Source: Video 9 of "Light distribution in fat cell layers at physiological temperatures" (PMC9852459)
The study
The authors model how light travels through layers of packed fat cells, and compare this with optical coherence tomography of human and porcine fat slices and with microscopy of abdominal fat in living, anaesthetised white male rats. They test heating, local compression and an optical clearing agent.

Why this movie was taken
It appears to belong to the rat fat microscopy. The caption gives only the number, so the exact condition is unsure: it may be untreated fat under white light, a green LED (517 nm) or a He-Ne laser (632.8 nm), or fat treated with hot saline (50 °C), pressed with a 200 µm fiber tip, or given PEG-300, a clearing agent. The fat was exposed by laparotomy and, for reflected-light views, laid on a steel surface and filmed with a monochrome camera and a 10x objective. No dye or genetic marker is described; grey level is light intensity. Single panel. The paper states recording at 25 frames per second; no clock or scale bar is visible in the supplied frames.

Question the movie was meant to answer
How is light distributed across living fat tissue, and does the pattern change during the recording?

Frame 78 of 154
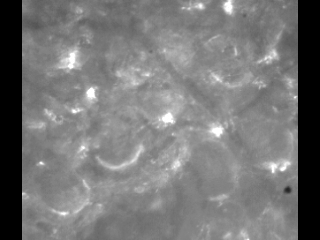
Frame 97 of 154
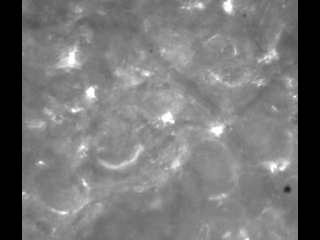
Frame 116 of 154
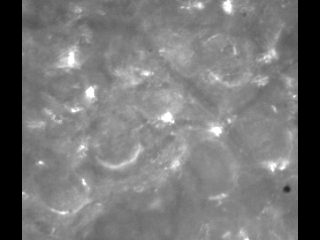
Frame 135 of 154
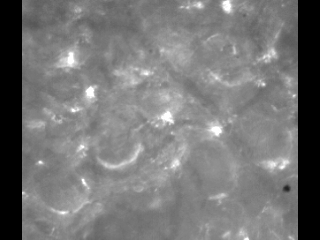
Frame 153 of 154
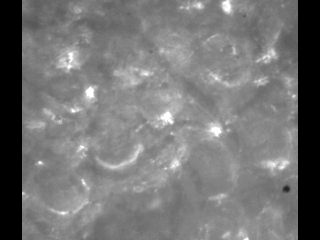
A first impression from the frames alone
A light patch made by the fat acts as a natural detector of single passing dark bodies, probably red cells. Seen in frames (earlier notes): compact dark bodies about a tenth of an adipocyte across cross this patch in one direction. One takes about 0.3 s around frames 80-85, and two more pass within frames 141-153. The sheets show the patch whole at frame 1, notched at 144 and fragmented at 153. Known: haemoglobin absorbs light, and lipid droplets refract it. Inference: light concentrated or scattered by neighbouring adipocytes backlights a capillary, so cells that would be lost in the grey tissue become visible one at a time without dye. The later passages also agree with the faster side branch that may feed this capillary.

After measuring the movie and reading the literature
Dark bodies, probably blood cells, dim a hotspot
In one clip of living rat fat, four small dark bodies that are probably blood cells drift the same way along a fine vessel, and the two that could be measured both outside and inside a bright spot stood out three to five times more strongly inside it.

What cannot be settled comes first. There is no label, second wavelength, focus series or occlusion, so which cells these are, and whether light truly comes from behind them, is inferred. Everything rests on one patch in one 5-second clip.

The dark bodies are real. After removing copied frames and registering the movie, four compact shadows about 5 pixels wide use one curved lane, all four from right to left. The first reader listed three; a slower one at frames 27-45 was missed. The lane joins a side branch, and the vessel trunk also shows one-way flow. Neighbouring lanes show no such tracks. They are objects carried in a fine vessel, not flicker.

By the bar in Fig. 8(b5), the same field after compression under green light, they are about 6 µm wide and mostly move at 40-50 µm/s. Single red cells in a slowed capillary fit best, but the scale is uncertain by twofold and a white cell or small clump is possible.

The detector claim had to be narrowed. Three of the four bodies are already detectable in grey tissue, as dips of 3-5 %. The two measured in both places deepen in the patch, from 4.7 to 13.4 % and from 3.3 to 15.6 %. So the hotspot helps, but it is not needed for detection. Two results go against a simple back-light: the equally bright right rim of the patch shows only 3-8 % dips, and a grey branch without a hotspot shows dips of 6-7 %. In favour, body width is about the same in and out of the patch, which a simple focus change would not predict. Depth or vessel geometry remains a strong rival.

Two of three bodies carry a bright lobe beside the shadow as they cross; the slow one does not clearly. For those two, bending of light as well as absorption is likely, although a bright ridge lies there and may exaggerate it. Some late breakup of the patch is slow dimming.

An automatic tracker found nothing in four other movies, but it found only one of the four known bodies here, so absence elsewhere means little.

The paper describes hotspots and says pressing reveals vessels, but I saw no mention of moving cells. Blood cells seen without dye by tissue-scattered green light are established. What is left is a modest, uncertain case: fat hotspots may supply that light by themselves. A focus series, two wavelengths and labelled red cells would decide.

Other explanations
1. White cells or small clumps, not single red cells: about 20 %. For: sparse (4 in 5 s), slow, fourfold speed range, scale unsure by 2x. Against: about 6 µm by the figure bar.
2. Local depth, focus or vessel geometry, not backlighting, sets the contrast: about 40 %. For: equally bright rim shows weaker dips; grey branch shows 6-7 % dips. Against: body width does not change for A or B; one focal plane, so not excluded.
3. Absorption only, no bending: about 15 %. For: Z has no sustained lobe. Against: strong lobes with A and B. The lobe lies on a bright ridge that may amplify it.
4. Drift, breathing or lamp flicker: under 3 %. Against: neighbouring lanes lack the tracks, other patches out of step.
5. Compression or duplicate frames: under 3 %. Copies removed, tracks continuous.

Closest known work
Nearest opened: PMC13600732, back-illumination by tissue scatter shows single red cells flowing in a human tongue capillary (530 nm, 200 frames/s). Same: unlabelled single cells seen by back-scattered green light. Differs: engineered source, high NA.
PMC10587353 (opened): oblique back-illumination, 530 nm, gives phase gradient plus haemoglobin absorption of blood cells in human oral mucosa. Same contrast principle; engineered light, leukocyte focus.
PMC9852459 (source, opened): same tissue and hotspots; no cells.
PMC5015119, PMC6584696 (abstracts only): label-free single blood cells in vivo by holography and by handheld microscopy.
Left as new: only the setting, a natural hotspot in fat at NA 0.25, in one clip. I found no paper on it in the searches made.

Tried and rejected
Visible only in the hotspot: rejected; A, B and C are detectable in grey tissue. Brightness alone sets contrast: rejected by the equally bright rim. Simple defocus upstream: not supported, widths equal. My earlier fivefold gain for A came from 2D peaks; the lane measure gives 2.9x. Total patch light as a counter: fails, slow dimming of about 4 % exceeds one cell's effect. Dark/bright sum balance: unreliable because the reference drifts. Drift, flicker and duplicate frames: rejected.

